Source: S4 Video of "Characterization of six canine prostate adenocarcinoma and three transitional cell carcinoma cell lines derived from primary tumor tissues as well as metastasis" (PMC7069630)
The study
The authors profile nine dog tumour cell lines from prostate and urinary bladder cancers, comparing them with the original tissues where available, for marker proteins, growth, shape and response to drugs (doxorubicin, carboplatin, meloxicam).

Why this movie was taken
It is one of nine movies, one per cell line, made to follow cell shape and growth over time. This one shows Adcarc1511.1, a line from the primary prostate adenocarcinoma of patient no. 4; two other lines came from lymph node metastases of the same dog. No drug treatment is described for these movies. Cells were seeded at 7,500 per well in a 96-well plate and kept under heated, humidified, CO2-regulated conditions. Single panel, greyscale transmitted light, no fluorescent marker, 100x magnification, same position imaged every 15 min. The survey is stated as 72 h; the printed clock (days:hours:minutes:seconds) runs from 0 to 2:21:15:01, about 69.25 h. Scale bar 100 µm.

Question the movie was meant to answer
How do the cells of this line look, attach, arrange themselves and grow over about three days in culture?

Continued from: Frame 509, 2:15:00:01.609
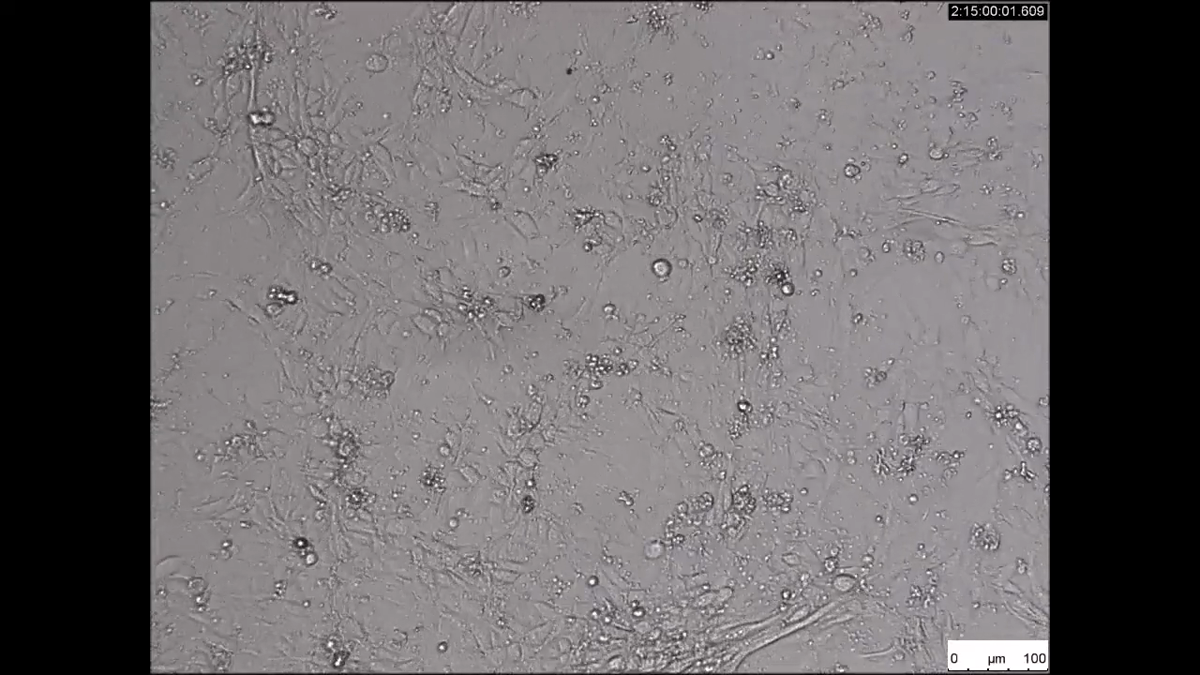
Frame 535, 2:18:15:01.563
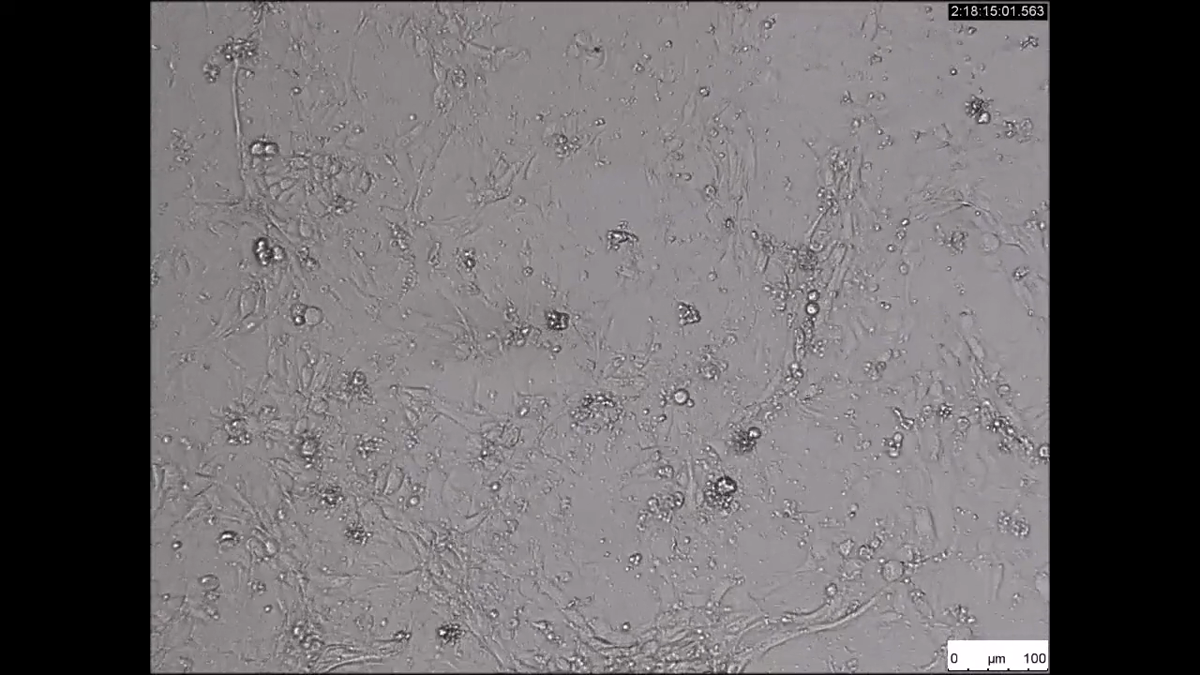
The sheet's middle has stopped pulling apart and is being relinked. The lower beaded group, which had been sinking, now drifted sideways by about 20-30 µm, its densest part rising about 15-20 µm, while a dark body above it sank about 25-30 µm. Elongated cells and beads now form a curved cord between the upper group and that body, so cohesion persists, although a small tear remains possible.

Tension has shifted elsewhere. The bottom rope thinned and flattened from about 65 h, and a diagonal bundle formed at lower left. At upper left, strands drew into a long, taut cable; below it, two refractile groups approached each other, suggesting local contraction. Overall flow has slowed to about 8 µm/h, roughly a third of its pace near 45 h.

The "surviving balloon" turned out not to be a passive swollen corpse: it budded by 64.5 h, became beaded by 65.75 h and then a small rough clump, as in apoptosis. A second round body appeared nearby by 65 h and then budded, also favouring death. The paired upper-left bodies still have not re-spread after five hours, weakening the case for division.

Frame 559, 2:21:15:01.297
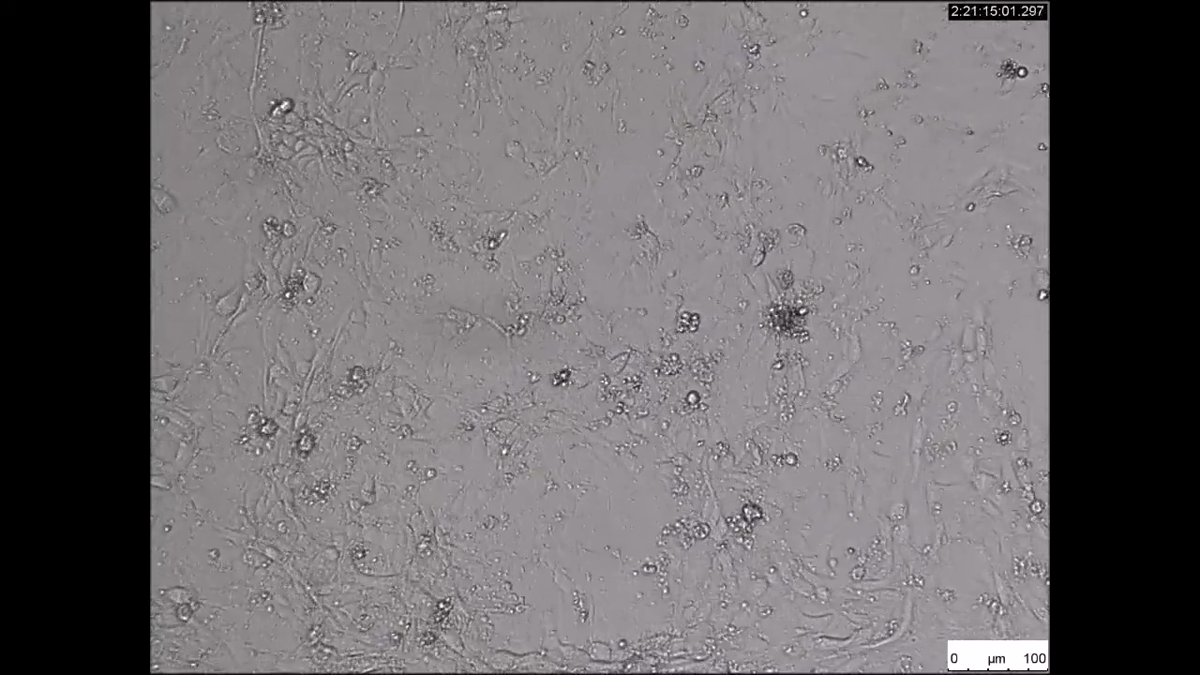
The relinked cord did not last: its cells and beads contracted into one dense, dark aggregate, showing that the sheet can gather material but not hold that bridge. The upper group dropped about 55 µm and compacted between about 66.75 and 67.75 h, then stayed put, while the lower link faded. Release or failure of a tensed strand, with cells re-spreading or dying, would explain this.

On the right, upper clumps drifted up about 30-50 µm and lower ones downward, and long, thin cells between them run along that axis, fitting stretch. The left centre barely moved, and the sheet as a whole now flows at only about 7 µm/h. The bottom rope thinned and bent, so tension there eased further.

Death continues. The central balloon shrank and darkened from about 68.25 h, and one at the lower right disappeared. The upper-left pair became irregular without re-spreading, further favouring death.

Over three days this line formed a cohesive, mobile sheet that kept dividing as it reached confluence, but no division is clear in these last hours amid accumulating debris, so coverage alone cannot measure growth.

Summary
These canine prostate tumour cells build a cohesive sheet that stays mobile, probably through junctions, lamellar spreading and actomyosin tension, none of which is labelled. At 0 h, attached spindle cells, short chains and thin islands left most of the surface bare. Islands merged by 9 h and formed a network by about 18 h. Coverage, counted generously, rose from under half at 1 h to about 70% at 18 h, 90% at 35 h and nearly all by 44 h. Spreading, movement and division all contributed: about a dozen cells rounded, split and re-spread in the first 9 h, and metaphase-like plates or splitting cells recurred inside the sheet until about 46 h.

Flow sped up as the sheet closed, from about 8 µm/h at 20 h to about 25 µm/h near 44 h. It turned as a vortex from about 44 to 56 h, opened into a broad drift by 60 h and slowed to about 7 µm/h by 69 h. Elongated cells repeatedly gathered into bundles and cords that later frayed, consistent with shear and changing tension. From about 35 h, swelling, beading and collapsing bodies became more common, indicating increasing death.

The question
The movie answers this partly. Shape is clear: spindle cells and flat islands coexist at 0 h, and elongated cells later form bundles (50.5 and 56 h). Arrangement is also clear: the scattered cells of 0 h have become a thin, nearly complete sheet by 35 h. Attachment is partly shown, because most cells had already attached before the clock started; one compact group spread from about 10 h, contracted twice and flattened by 22 h, and mitotic daughters re-attach within about an hour or two. Growth is shown but not measured. Divisions are clear, for example at 0.25, 7.75, 17.25, 24.75, 36.5, 39.5 and 46 h. After about 52 h none is clear, while debris accumulates. One field without full cell counts cannot give a doubling time.

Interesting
1. The near-confluent sheet rotates as a vortex with a moving pivot, then slows about threefold. Debris moved in opposite directions while a speck on bare plastic had stayed put until 37 h, so I am confident in the rotation, but not in its cause. In models and corneal epithelial sheets, uncoordinated crawling coupled through an elastic sheet is enough to make swirls (PMC7075903). The slowing could reflect crowding, weaker traction or declining health. Nuclear tracking with traction force microscopy, plus cadherin or myosin inhibition and medium exchange, would separate these.

2. Spindle cells join sheets, and bundles later re-spread, suggesting interchangeable states and perhaps partial epithelial-mesenchymal plasticity. My confidence is moderate for the shape change and low for a change of identity. Sparse labelling to follow single cells, then staining for E-cadherin, vimentin and keratins, would separate plasticity from mixed populations.

3. Death rises without a described drug while cells are still dividing, with both balloon-like swelling and apoptosis-like beading. Nutrient depletion, crowding or imaging stress could contribute. I am fairly confident that death increases, but not about the pathways, and some debris may drift in. Live annexin V, caspase-3/7 and membrane-permeability dyes, with medium-exchange and unimaged controls, would distinguish these.

